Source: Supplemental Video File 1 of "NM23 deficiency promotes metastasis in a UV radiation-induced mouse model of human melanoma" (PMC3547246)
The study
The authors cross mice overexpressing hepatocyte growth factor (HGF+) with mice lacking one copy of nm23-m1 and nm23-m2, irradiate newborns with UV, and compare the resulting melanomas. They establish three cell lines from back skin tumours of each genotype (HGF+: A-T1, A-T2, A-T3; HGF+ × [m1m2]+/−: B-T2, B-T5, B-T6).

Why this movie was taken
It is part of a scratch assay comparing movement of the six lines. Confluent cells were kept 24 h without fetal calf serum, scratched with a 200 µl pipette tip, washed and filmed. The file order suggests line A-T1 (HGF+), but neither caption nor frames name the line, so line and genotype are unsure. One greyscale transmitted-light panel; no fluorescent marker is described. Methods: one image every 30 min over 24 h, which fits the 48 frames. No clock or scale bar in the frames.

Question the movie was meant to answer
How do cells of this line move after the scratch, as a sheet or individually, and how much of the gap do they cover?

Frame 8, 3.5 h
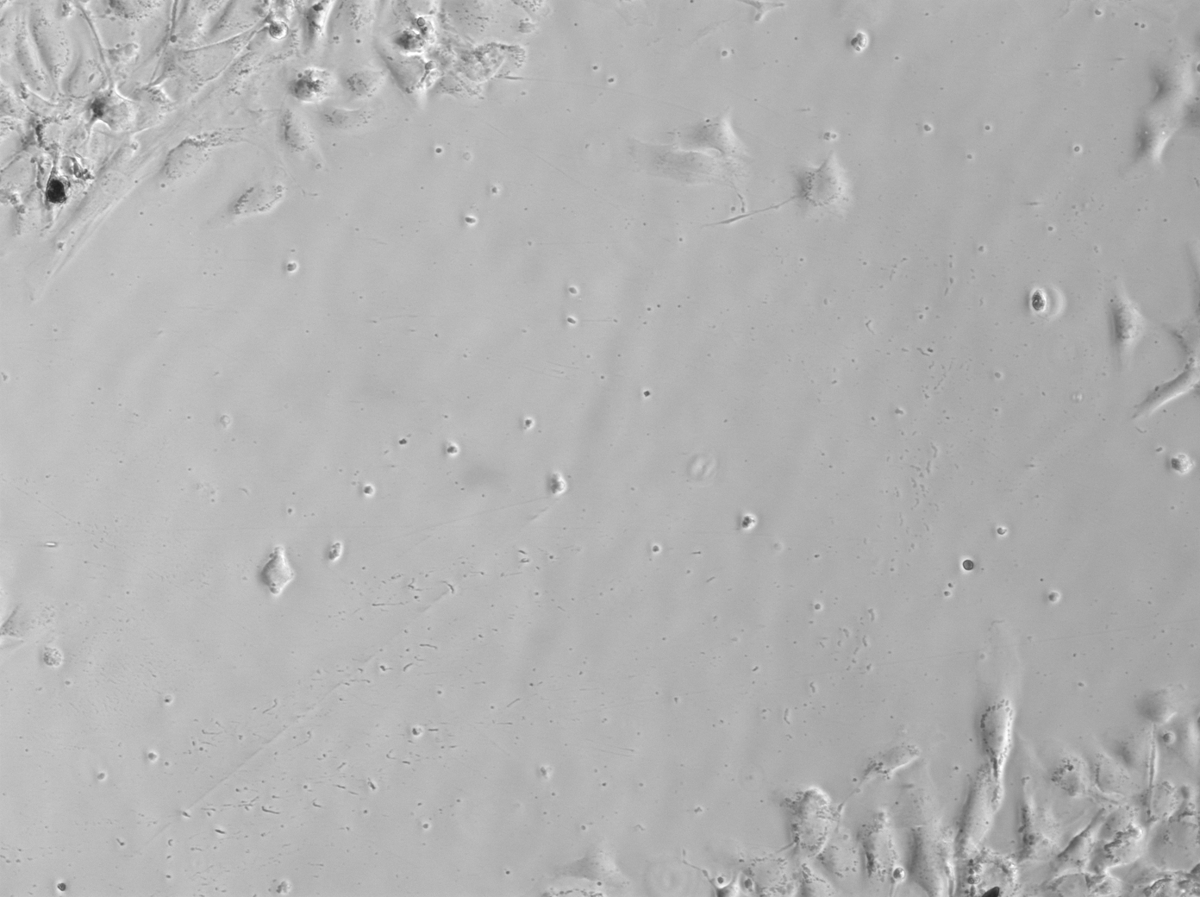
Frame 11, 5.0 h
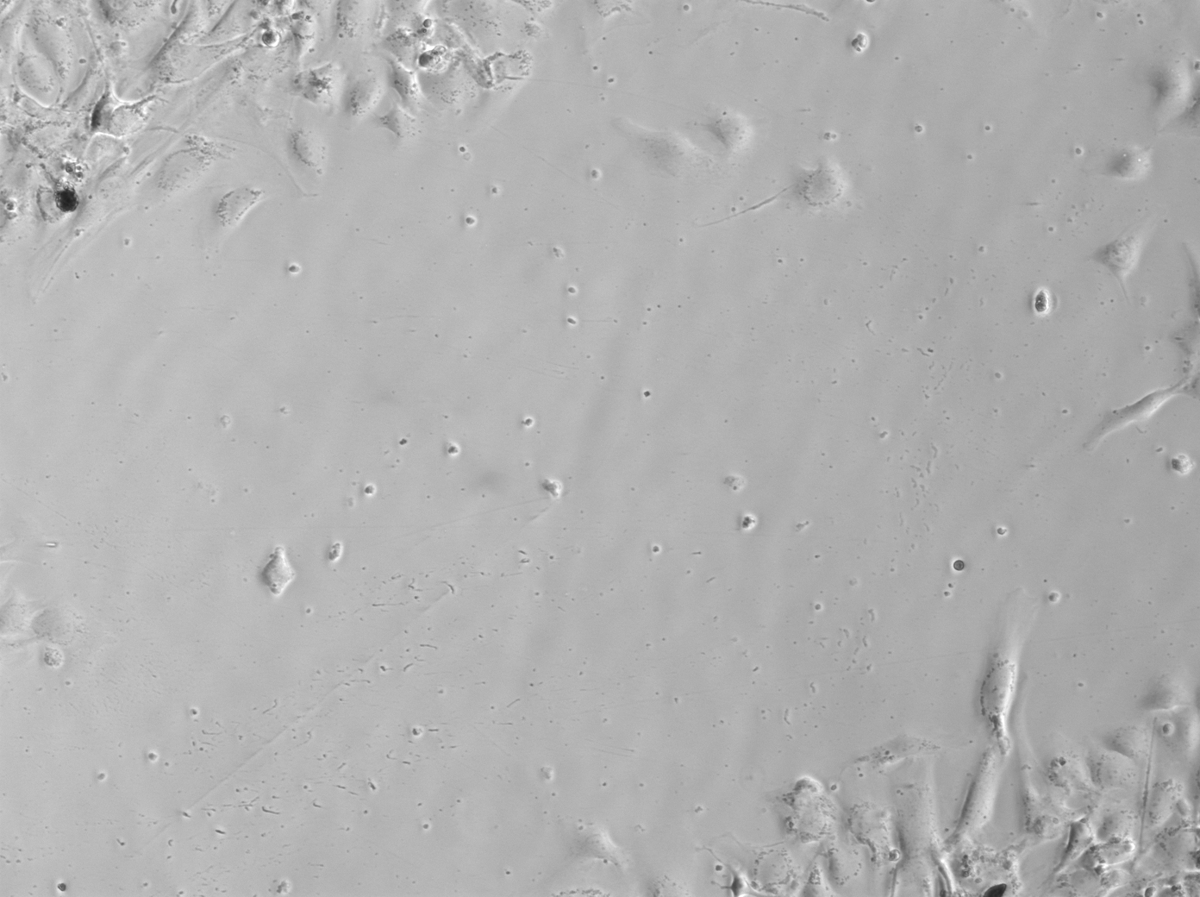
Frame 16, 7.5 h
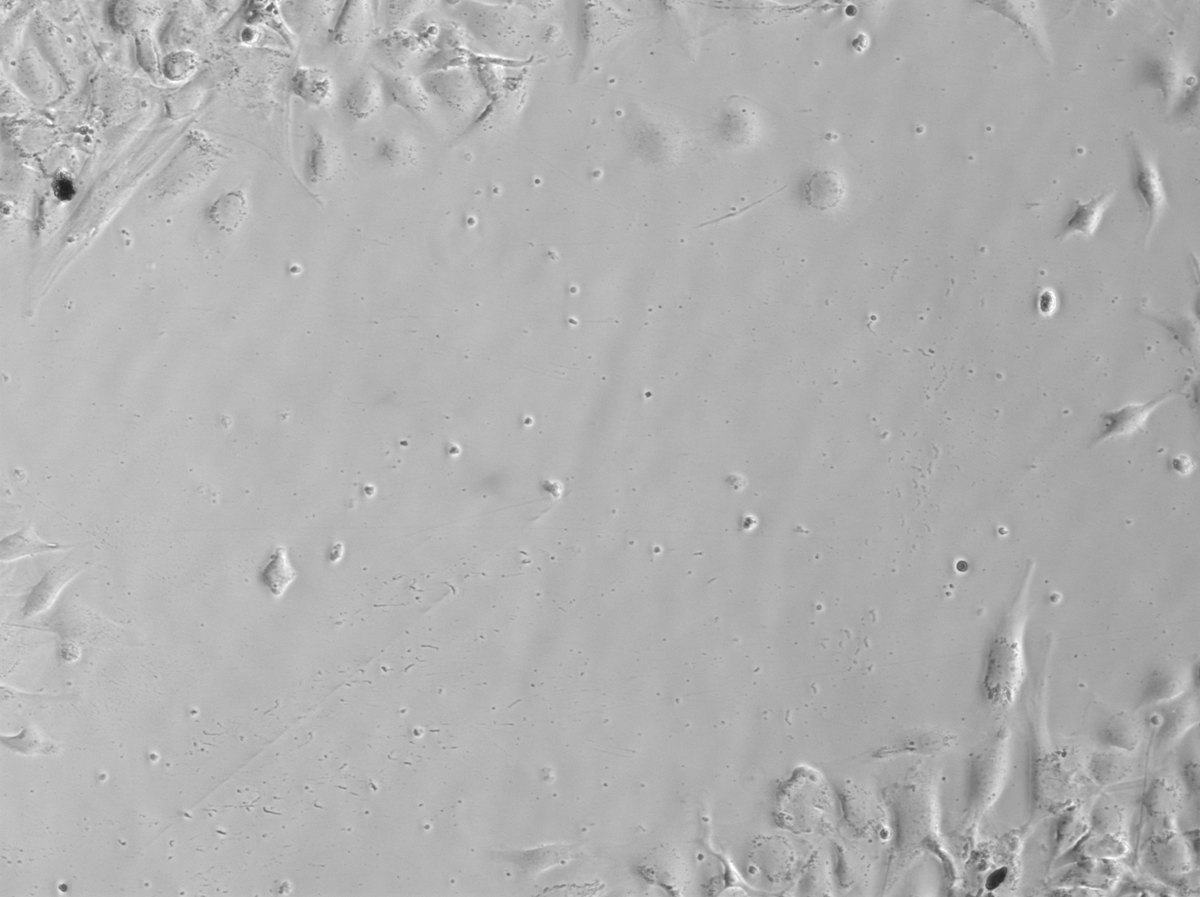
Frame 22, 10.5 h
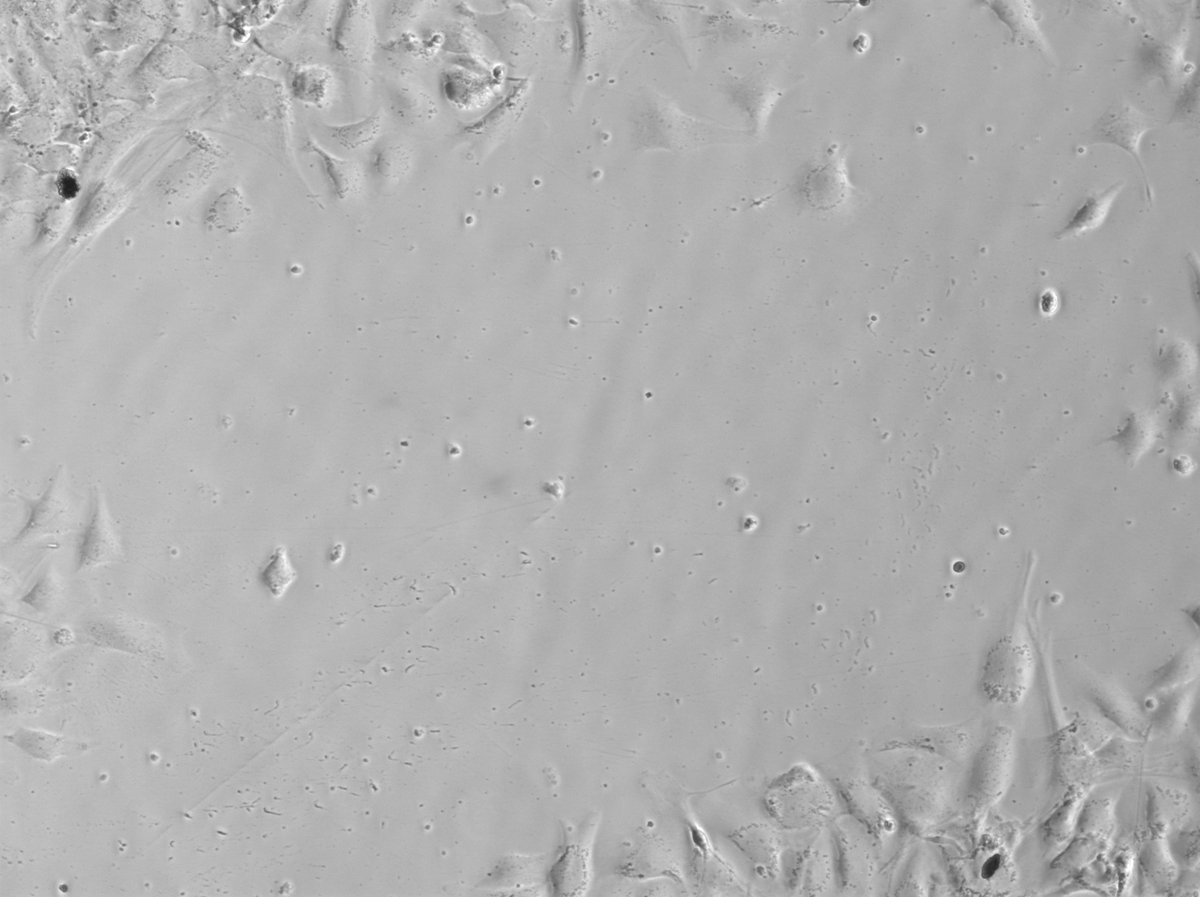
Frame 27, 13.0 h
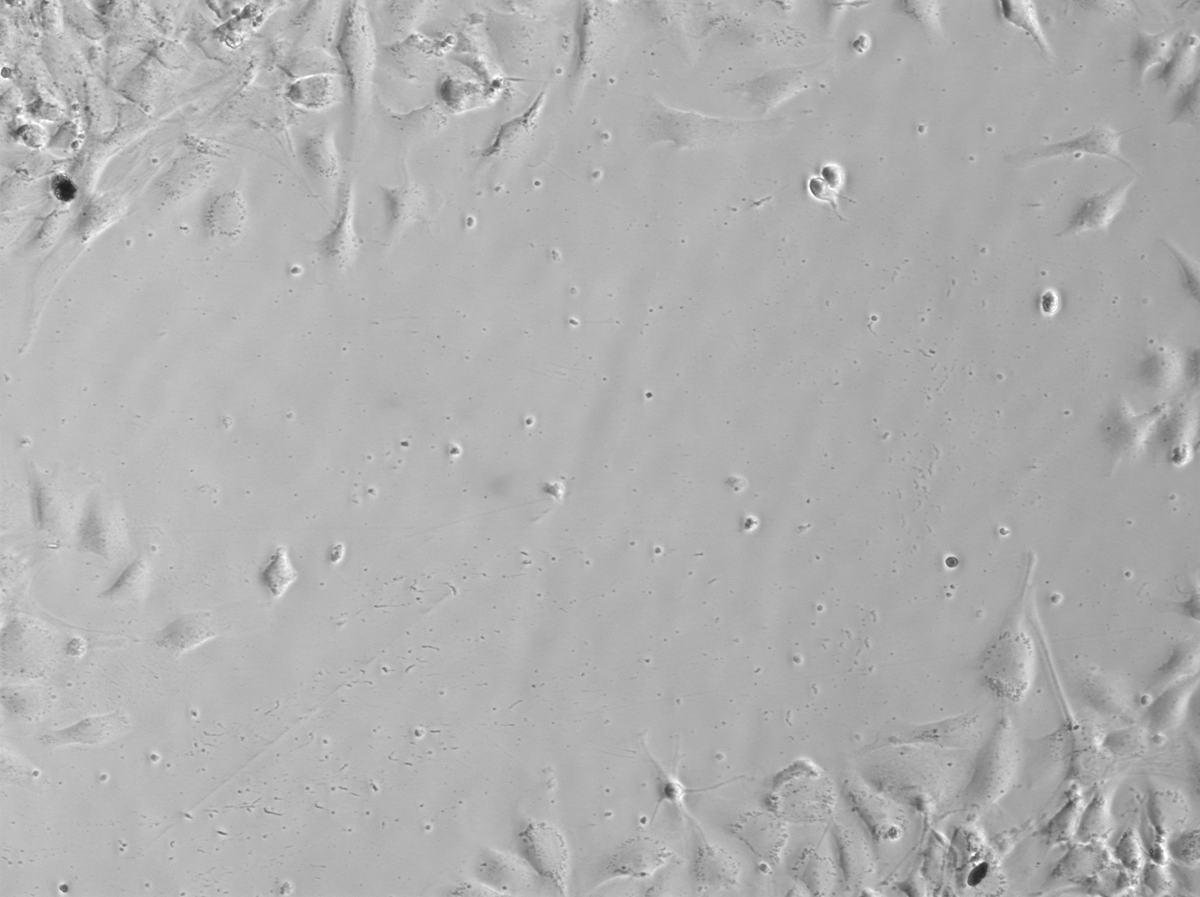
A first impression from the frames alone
Loss of a rear tether goes with loss of polarity and arrest, not with a burst of movement. Seen: four cells lose direction at about the time they lose a tail or rear link. The granular neighbour at the lower edge trails a tether at 3.5 h, then flattens along the margin once it is gone. The stranded cell becomes a symmetric disc as its tail is left on the substrate (by 7.5 h). The leader's body stops at about 6.5-7.0 h while its link to the spindle cell thins, and the link is gone by about 8.0 h. The upper-edge granular cell advances with a long tail to about 15.5-16.0 h, is compact at 16.5 h and gains no more ground. Known: in other crawling cells, tail release often relaxes the membrane and renews protrusion, so arrest is not the expected outcome. Inference: rear anchorage or rear contact may supply the tension or contact cue that holds the front in place. The simpler alternative is a common cause: a depolarising cell withdraws front and tail together. The order is barely resolved at 30 min, and the notes did not link these cases.

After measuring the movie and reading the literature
Losing a tail does not stop these cells
In scratch films of mouse melanoma cells, three of the four cells said to stop on losing a tail or rear link were already slowing before it parted and the fourth never crawled, while in six other hand-picked losses the cell kept moving.

The tests that would decide the proposal, an unselected score of every tail loss and laser cutting, were not made here; the second cannot be done on existing films. What follows disproves a rule but gives no frequency and no mechanism.

The first reader proposed that melanoma cells stop and lose direction when they lose a tail or rear link. The losses at the two lower-edge cells and the upper-edge cell are real. In these three of the four named cells, slowing began before the rear finally parted. The lower-edge leader falls from 16 to 3 px per half hour before a gap opens at 7-8 h. The granular neighbour drops to about 5 px per frame with its tether in place. The upper-edge cell gives the cleanest order: its front stalls from 13.5 h, its tail tip stays put until 14 h, and only then is the tail drawn in, over about two hours. The fourth cell, the disc, barely moves at all, and the strand beside it first hangs from a neighbour.

Two points go against a simple reading. The leader's rear was already sliding forward while its front slowed, so for that cell only the final parting, not the start of withdrawal, comes after the slowing. And the upper-edge cell does become compact after its tail is gone. The leader does not: its front process lasts to the end of the film.

Six hand-picked losses in five other cells were all followed by movement over the next two hours. Two sped up. Right-edge cell B, nearly still for hours, moves 7-21 px per frame once its rear lets go, and the MOESM13 cell moves 29-44 px per frame, against 12 before. A 39 px step I first read from template matching was not confirmed by segmentation. Cell B's earlier release was followed by about 150 px of travel, with a sharp turn. The MOESM11 event is loss of a neighbour rather than of a tail. In MOESM12 one method shows a pause and the other does not. The MOESM10 cell only creeps, then flattens some four hours later.

The best account is familiar: front drive fades and the rear is withdrawn during or after it; at times a released rear frees a stalled cell. The source paper does not discuss cell tails in the passages read, and Fig. 5 shows little travel in HGF+ lines, so stops are expected. Opened papers link rear retraction to starting or sustaining movement or describe joint front and rear defects. Nothing new remains.

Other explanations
(a) Rear tension or contact holds the front, so loss causes arrest (the finding's hypothesis): about 4%. For: upper cell compacts after loss, disc becomes symmetric after losing contact; rear withdrawal and slowing overlap in the leader. Against: 3 of 4 slow before separation, in the upper cell the front stalls before the tail starts to withdraw, 6 of 6 other events are followed by movement. Needs laser cutting: cannot be run.
(b) Rear release promotes advance: about 10% as a general rule. For: 2 of 6 events accelerate. Against: the four named cells and MOESM10 do not.
(c) Coincidence and selection: most cells of the presumed A-T1 line hardly travel (Fig. 5a), so any event tends to lie near a stop. Likely contributes; needs an unselected score, which was not made; my six events are also selected.
(d) Cell cycle: may contribute to the disc, which divides at f26-28, about 5 h after it was already disc-like; no evidence in the others.

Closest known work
Nearest opened: PMC5863766 (passages). Dictyostelium; in repellent, rear retraction breaks symmetry and protrusion follows, timed at 1 s. Same: asks which end moves first. Differs: amoeba, chemical cue; supports movement after rear retraction, not arrest.
PMC6863396 (opened, passages): cancer cells in 3D matrix; low rear membrane tension reinforces retraction and persistent movement. Differs: 3D, molecular; opposite in sign to the claim.
PMC3522597 (opened, passages): CD82 impairs lamellipodia and tail retraction together in Du145 cells. Same: joint front and rear defect. Differs: overexpression.
PMC10881163 (abstract only): fibroblasts show transient protrusions and abrupt tail retractions.
Nothing new is left after the tests.

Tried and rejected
Drift or splices: rejected. Strand as the disc's tail: not supported, it first hangs from the neighbour. Leader losing polarity: rejected. Template tracks jumped to other cells in MOESM13 (f18) and MOESM12 (f19); the 39 px step of cell B was a tracking error or overestimate; segmentation replaced them. Segmentation also merges or clips: MOESM11 before f24, upper cell f26-28, cell B at f28, MOESM10 rear and MOESM12 f15-19 were not used for steps. The strand's elongation while apparently without a nucleus was noted but not pursued (no nuclear marker).

